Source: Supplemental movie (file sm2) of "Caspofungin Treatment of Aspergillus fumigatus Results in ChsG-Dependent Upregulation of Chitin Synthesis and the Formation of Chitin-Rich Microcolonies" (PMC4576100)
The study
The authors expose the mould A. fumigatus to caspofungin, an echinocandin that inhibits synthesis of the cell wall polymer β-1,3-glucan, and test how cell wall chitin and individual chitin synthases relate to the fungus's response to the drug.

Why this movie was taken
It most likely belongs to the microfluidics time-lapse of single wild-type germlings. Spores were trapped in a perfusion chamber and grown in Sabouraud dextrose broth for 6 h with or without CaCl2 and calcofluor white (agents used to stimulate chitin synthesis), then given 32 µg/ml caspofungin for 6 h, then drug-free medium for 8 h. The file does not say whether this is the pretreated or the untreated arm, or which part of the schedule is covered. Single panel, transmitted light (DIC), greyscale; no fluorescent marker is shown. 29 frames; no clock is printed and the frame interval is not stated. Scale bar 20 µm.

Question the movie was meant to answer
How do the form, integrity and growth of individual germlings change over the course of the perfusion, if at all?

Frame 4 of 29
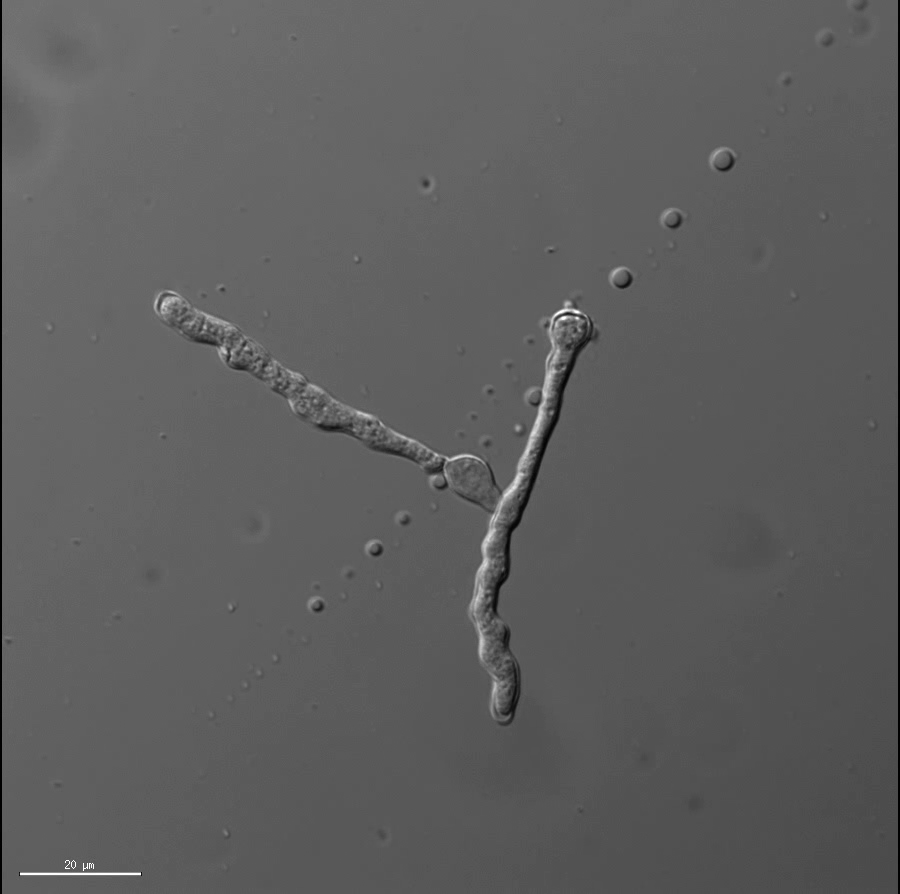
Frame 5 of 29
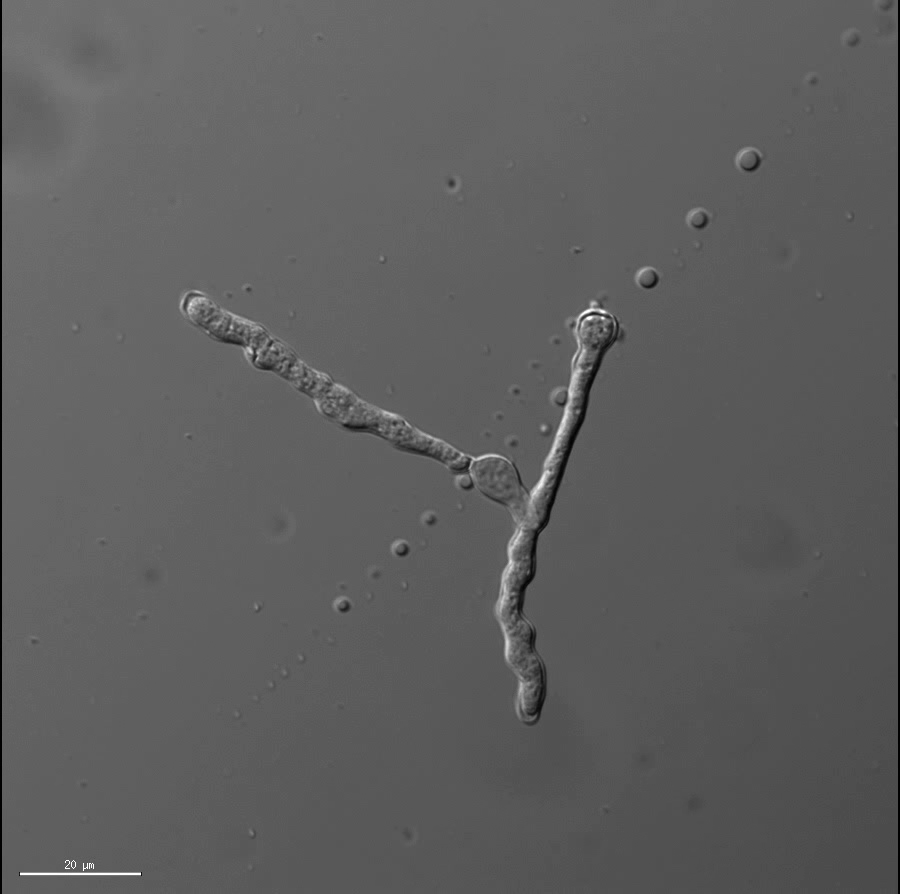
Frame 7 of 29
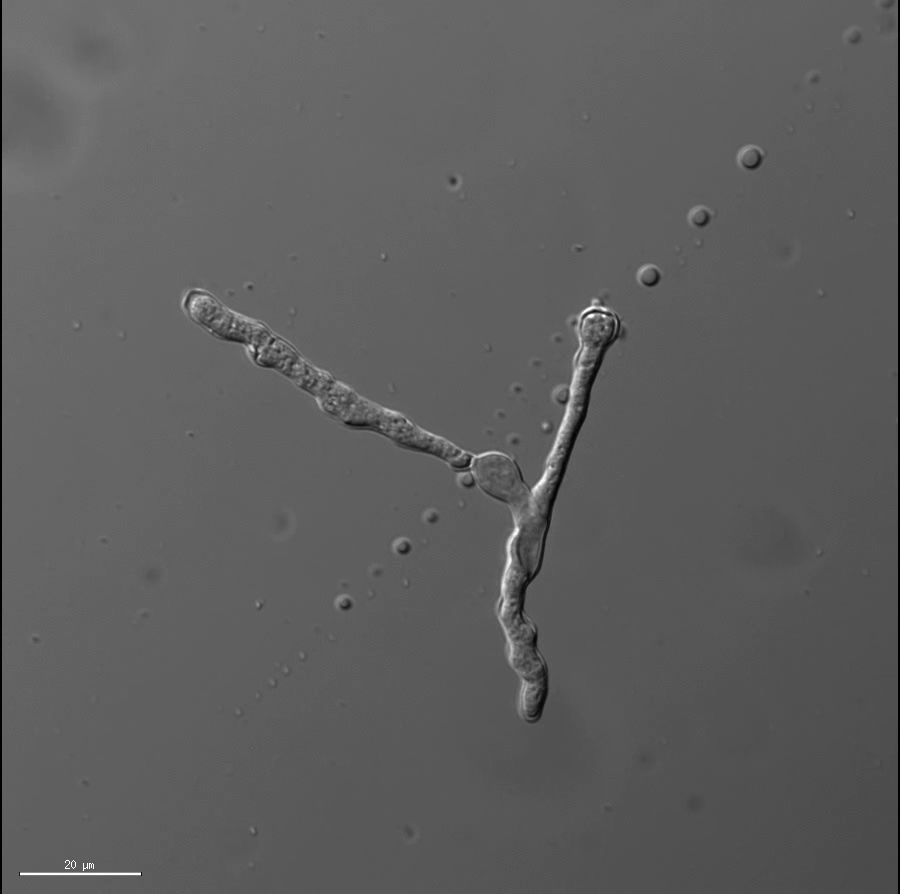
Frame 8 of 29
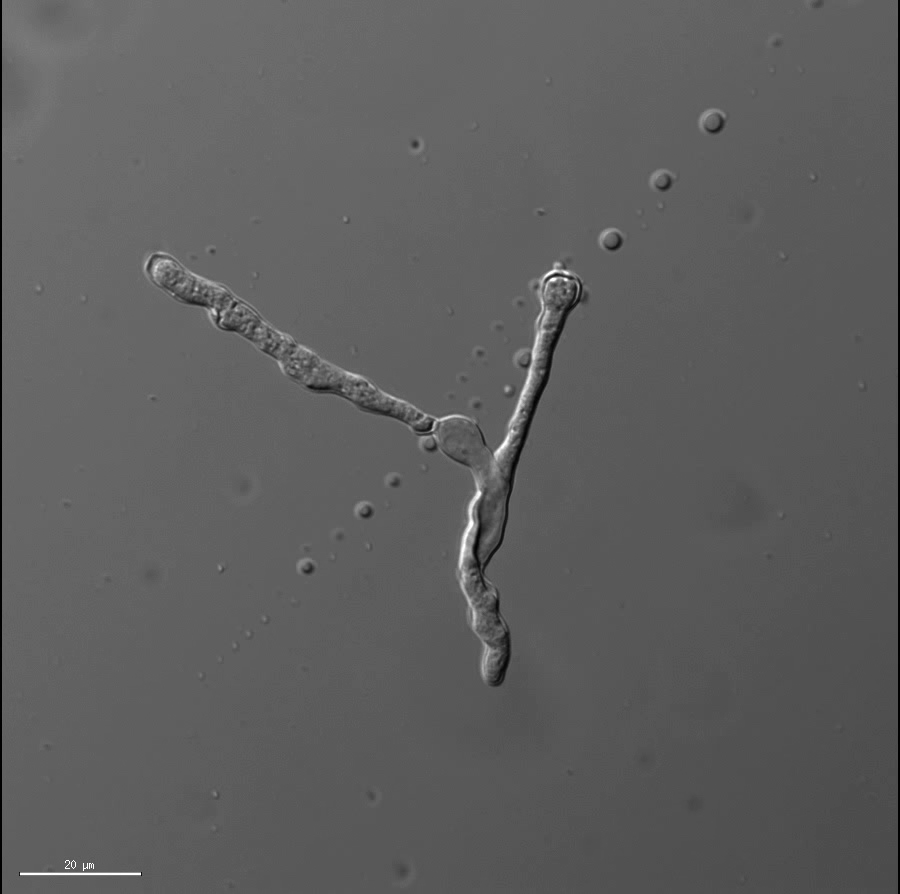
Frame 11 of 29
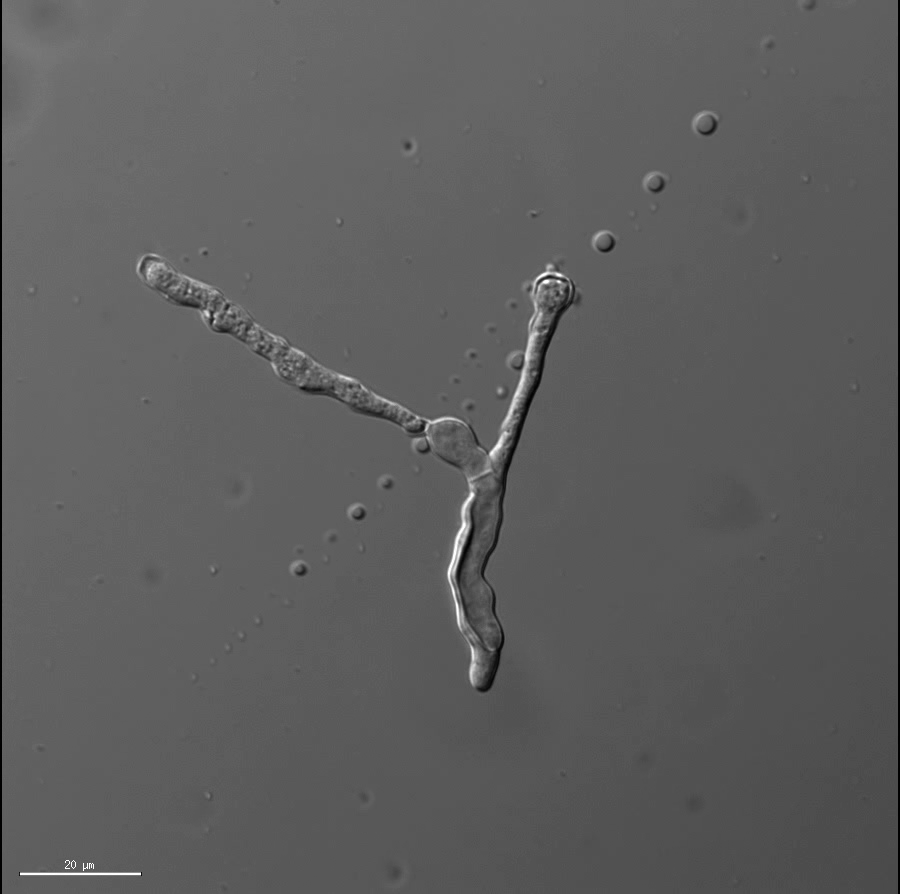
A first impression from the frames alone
A living tube may grow inside the dead tube of a different germling like a piston. Seen: the advancing end is narrow and pointed in frames 7-8, then rounded. By frame 10 a bright transverse line at its front spans most of the shared outline. The neighbour's granular contents are replaced along the way, and its apical clear cap fills before the tip emerges beside that apex (11-12). A similar transverse front appears in frames 24-25, when the replacement tip is probably inside its own dead tube. Inference: this similarity favours entry into the neighbour and later exit, which would be intrahyphal growth between individuals. The separate outlines in frames 12-13 also fit a tube pressing a dead hypha flat.

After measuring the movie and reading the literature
A fungus may grow inside its neighbour's tube
In one event in one movie, during caspofungin treatment, a new tube from one mould spore met the side of a neighbouring germling that had stopped growing, advanced within its outline, probably inside its wall, emerged beside its tip and burst.

Depth was not imaged, so whether one tube lies inside another cannot be proved here. What follows is one event in one movie.

Two A. fumigatus germlings lie close together. After frame 1 both change texture and neither original tube visibly extends again. The first germling's conidium swells and sends out a tube that meets the second germling's side in frame 4. It advances along the distal half, appears beside the apex in frame 12 and has burst by frame 13. From Fig 1B this is mostly the caspofungin period (inference).

Two findings favour growth inside. In the two frames where the tip has passed all measured rows (11 and 12), the right edge still carries the old hypha's own bumps after the left edge and overall bend are removed: partial correlation 0.76 and 0.79. In frame 9 the rounded tip appears enclosed by a separate outer line. The transverse line ahead of the tip also resembles known own-tube intrahyphal growth in frame 24 and in sm1.

Other measurements do not decide. The outline widens on both sides from 30 to 45 px and recoils to 38.5 px at the burst. The neighbour's apical gap closes by frame 8, with the front about 20 um away. An external tube squeezing a soft hypha could do the same. The doubled margin after the burst may be the burst tube's own wall.

Several results go against the reading. One noisy row widens before the front arrives. Frame 18 fits better with a 10 px shift. Line counts show no double wall in frames 7-12. A refractile ribbon and teardrop apex look like a squashed hypha. I put lumen growth near 60% and external squeezing near 35%.

In sm1, one branch crossing a dead hypha from outside goes straight over with its own outline, but steeply, so it is only a contrast. One other branch may enter the side of a burst branch of its own germling. No other movie shows a resolved case between two germlings.

The paper prints this event in Fig 1B and reports intrahyphal growth within dead cells, with arrows starting at the later replacement tip. In the passages read it does not say that one germling occupied another. Later work describes regrowth across septa of the same hypha. What may be new is only the route between individuals. Two-colour strains with optical sections would settle it.

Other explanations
(a) Tube outside, over or beside the soft hypha, pressing it flat: about 35%. For: ribbon plus teardrop apex; recoil, two-sided widening and pushed contents also follow; the neighbour's own edge lying under or over the tube could leave the bumps and the second line in view. Against: the outline after passage is wider than the old hypha yet still carries its bumps in frames 11-12; the frame 9 tip seems enclosed. The sm1 outside crossing keeps its own outline and goes straight over, but it is one case at a steep angle, so it is not a test of growth alongside. No case of a tube growing along an old hypha known to be outside it was measured.
(b) Fusion with cytoplasm flowing in: about 3%. Against: a sharp rounded front persists and the neighbour never revives.
(c) Neighbour's own intrahyphal regrowth: about 1%. Against: the front is continuous with the conidium's outgrowth.
(d) Drift, focus or splice: about 1%. Field jumps up to about 45 px exist but were removed by bead registration.

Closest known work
Nearest opened: PMC4576100 (source; Results, Methods and search passages read): intrahyphal growth within dead cells, including these images; not said to be between germlings.
PMC12884456 (opened, passages): A. fumigatus under caspofungin, forward growth from the apical septum and backward growth from a branch septum into lysed compartments. Same kind of growth; same hypha, across a septum.
PMC11069582 (opened, passages): intrahyphal hyphae from the apical-most septum after lysis; same hypha.
PMC5567307 (opened, passages): intrahyphal hyphae by electron microscopy in a Cryphonectria mutant; origin of the inner hypha not stated in the passages read.
PMC3334906 (opened, passages): echinocandin tip lysis without regrowth of lysed tips.
PMC5610538 (Moreno-Velasquez 2017): could not be opened.
PMC9225460: search hit only, mycoparasite growing alongside host hyphae.
Left as new, if real: side entry into a different individual's hypha, and exit beside its apex, in one event.

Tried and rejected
First registration was unreliable sideways for frame 12; replaced by bead matching. Dark-line counting failed to show a double wall in frames 7-12, had noisy controls, and its post-burst doubling is not decisive. Width correlation was weak in frames 9-11 (-0.02, 0.10, 0.48). Frames 9-10 of the bump test were dropped because they include rows ahead of the front. sm1 repeats many near-identical frames, so no rates were taken. Not run: the bump test on a known outside tube growing along a hypha, for which I identified no clean case.

